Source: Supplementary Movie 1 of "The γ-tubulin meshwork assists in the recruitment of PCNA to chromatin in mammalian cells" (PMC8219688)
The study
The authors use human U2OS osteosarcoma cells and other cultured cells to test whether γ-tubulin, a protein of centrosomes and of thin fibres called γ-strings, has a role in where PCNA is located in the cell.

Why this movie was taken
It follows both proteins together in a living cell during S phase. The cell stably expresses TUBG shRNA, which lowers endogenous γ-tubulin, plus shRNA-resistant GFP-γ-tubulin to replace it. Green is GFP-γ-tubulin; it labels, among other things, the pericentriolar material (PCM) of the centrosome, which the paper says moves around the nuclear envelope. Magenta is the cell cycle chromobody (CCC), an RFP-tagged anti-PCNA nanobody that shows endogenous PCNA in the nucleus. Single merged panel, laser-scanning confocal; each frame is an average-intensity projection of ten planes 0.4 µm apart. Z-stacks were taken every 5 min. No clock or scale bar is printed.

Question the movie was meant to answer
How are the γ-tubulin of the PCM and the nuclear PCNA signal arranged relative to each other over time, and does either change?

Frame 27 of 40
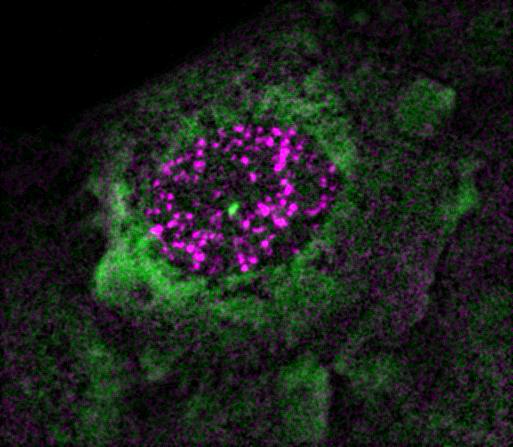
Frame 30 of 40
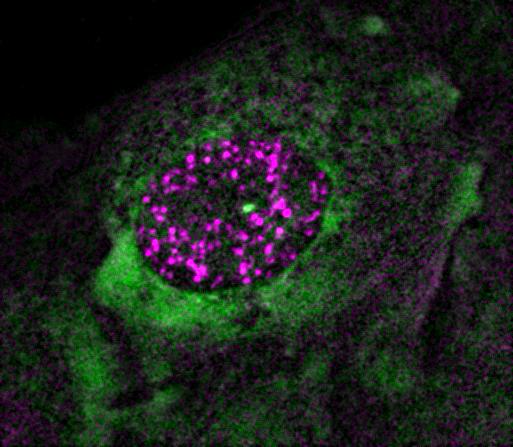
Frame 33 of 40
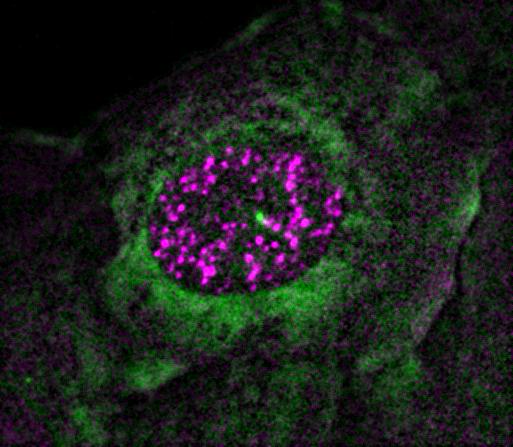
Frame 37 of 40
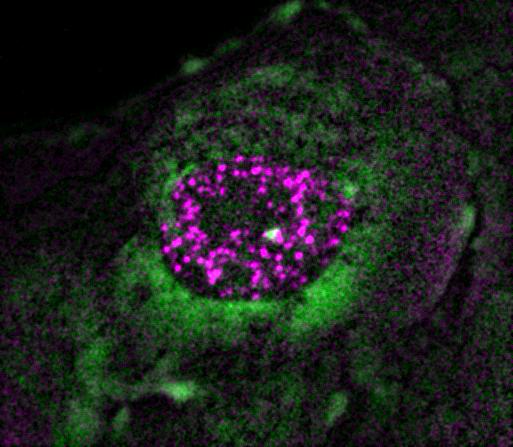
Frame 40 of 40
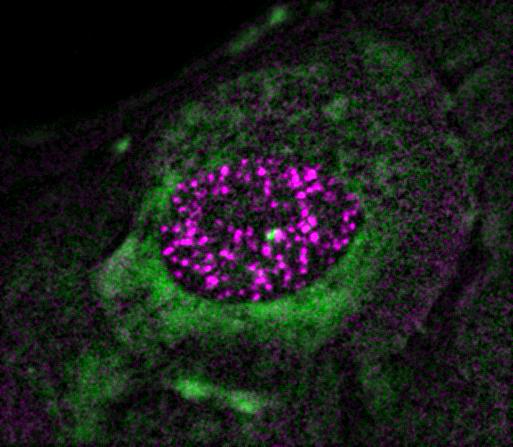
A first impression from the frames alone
The PCM drifts across the nucleus in one direction, then stays near the rim of a nucleolus-like area beside PCNA foci. A bright PCNA cluster in the rear part of the nucleus, on the side of the γ-tubulin-rich corner, can serve as a landmark. Judged by eye against it, the PCM shifts fairly steadily along the nuclear long axis from about frame 24 to 31, by roughly a quarter of the nuclear width. Its offset along that axis then changes little to frame 40, although it still shifts across the short axis. From frame 31 on, a focus touches or lies close to the PCM in nearly every shown frame. Earlier notes stressed changing neighbours in the cell's frame of reference. In the nucleus's frame, the late period looks more like arrival and partial parking. Possible causes are a real envelope tether, a groove in the nuclear surface near the nucleolus, or chance in a region now dense with foci.

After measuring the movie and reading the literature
Centrosome drifts across the nucleus, then pauses
In one human cancer cell copying its DNA, the centrosome slid about a quarter of the way along the nucleus in 35 minutes and then stayed in a small area, but while there it was no closer to the visible DNA-copying sites than chance predicts, and what made it move or pause was not tested.

This rests on one cell with one drift and one pause, and the cause is untested: the movie has no lamin or nucleolar marker and no depth information.

In this U2OS cell in S phase the centrosome (green PCM) overlies the nucleus in projection, so its motion can be read against PCNA foci. The first reader saw it drift one way, then park near foci at the edge of a nucleolus-like area.

The drift is real. After registration on the foci, with the PCM masked, it moves 45 px from frame 24 to 31, about 22% of nuclear length, in seven of seven steps. The offset from the fitted nuclear centre changes by the same amount. The PCM and an opposite shift of the nucleus both contribute.

The parking is partial. The PCM overshoots at frame 31 and falls back 17 px by frame 34. Steps are as large just after frame 31 as before (9.0 versus 7.5 px) and shrink only from frame 36. Displacement nevertheless plateaus, so frames 31-40 are confined to about 18 px.

A special relation to foci is not supported. Over frames 31-40 the nearest focus is 7.8 px away, against 8.0-8.4 px for random points on the same rim; 5 of 10 frames lie within 8 px, as expected. Contacts do rise after frames 24-30, but from below chance to about chance. The PCM lies near the area's rim in 8-9 of 10 late frames, more than random interior points, but also in most of frames 13-30, so this is not specific to the pause; both lie centrally.

The longer track swings back and forth, and at frame 13 the PCM was within about 10 px of its later site, then left in one step. I therefore favour ordinary persistent wandering, about 70%. Against it, shuffled steps rarely give such a run and pause (p=0.002, or 0.03 with all frames), though the windows were chosen after looking. A groove remains possible.

Movie 2, the only other movie with a visible PCM, does not repeat the arrangement: the PCM sits at the nuclear edge in S phase.

The paper says the PCM contacts growing foci and shuttles between them; Fig. 5b shows one time point. I found no nuclear-frame track or chance control. PMC7262599 already reports U2OS centrosomes beneath the nucleus, near its centroid in late S/G2. What is left as new is one S-phase track against nuclear landmarks, and a caution: in this projection, late contacts do not exceed chance.

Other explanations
1) Soft trap: groove or dent beside a nucleolus (about 17%). For: MSD plateau, smaller steps from frame 36, PCM near the rim in 20-23 of 28 frames 13-40. Against: rim proximity is not specific to the pause; near-identical site left after frame 13. Confounds: the area and the PCM both lie centrally; the area map comes from frames 27-40 and is carried back by chained registration; bleed-through subtraction round the PCM could itself thin foci along its path. Needs lamin and nucleolar markers with z.
2) Tether to PCNA foci or envelope (about 5%). For: slow co-movement over frames 31-36 (PCM +15, nucleus +20 px in x); more contacts than in frames 24-30; frames 36-40 rank 0.24-0.34 (0.42). Against: late distance at chance, and not shorter than from the PCM's own other positions (7.8 versus 6.3-6.8 px); late step vectors uncorrelated.
3) Nuclear rolling or tilt (about 5%). For: single projection; in-plane rotation of 16 degrees over frames 22-31. Against (inference): the stack is about 3.6 µm deep and the shift is roughly 4.5 µm at the rough 0.1 µm per px scale, so tilt alone would have to be extreme.
4) Registration or tracking error (about 3%) for the drift: opposed by half-nucleus refits and the ellipse-centre check. It remains a real worry for comparisons far apart in time.

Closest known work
Nearest: PMC7262599 (opened). U2OS centrosomes mostly lie beneath the disc-shaped nucleus; late S/G2 cells favour the nuclear centroid, G1/early S the edge; G2-arrested centrosomes move to a stable position, then make minor erratic movements; MSD measured. Same: cell type, place, directed move then stability. Differs: separating or congressing pairs in G2/prophase; no PCNA or nucleolar landmark.
PMC7290758 (opened): RPE1 centrosomes come closer to the nuclear centre, ventrally or dorsally, as the Golgi spreads in S phase. Differs: Golgi reference, no intranuclear landmark.
PMC10791920 (opened): LINC complex and envelope dynein position centrosomes in prophase. Differs: phase.
PMC8219688 (source, opened): contacts and shuttling stated, no chance control found.
PMC2850381 (abstract only): BICD2/dynein tethering in G2.
Left as new: one S-phase track against PCNA landmarks, with one run and one pause.

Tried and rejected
Step-size drop at frame 31: not found (p=0.36). Excess of foci near the PCM in frames 31-40: not found by nearest distance, four thresholds, ring intensity or random rim points. Rim parking specific to late frames: not found.
Results that point the other way or are unclear: frames 1-12 have foci nearer than random (5.2 versus 8.4 px, rank 0.27), but the sign reverses when peaks under the PCM are excluded (rank 0.63-0.66), and the magenta/green ratio there (0.37-0.57) exceeds the 0.30 subtracted, so bleed-through and real overlap cannot be separated. Frames 24-30 have foci farther than random (rank 0.65 in a check, 0.80-0.83), so contact does rise afterwards, from below chance to about chance. Frames 36-40 are closer (rank 0.24-0.42) but are five correlated frames.
Limits: chained registration was not tested for slow drift; frames 1-12 are weakly registered. Movie 2 segmentation is poor before about frame 109 and the PCM track is lost after about frame 255.
Changed from the first version: title no longer says 'by chance'; half-nucleus refits no longer presented as excluding chain drift; rim result and rise in contacts now stated against my reading.

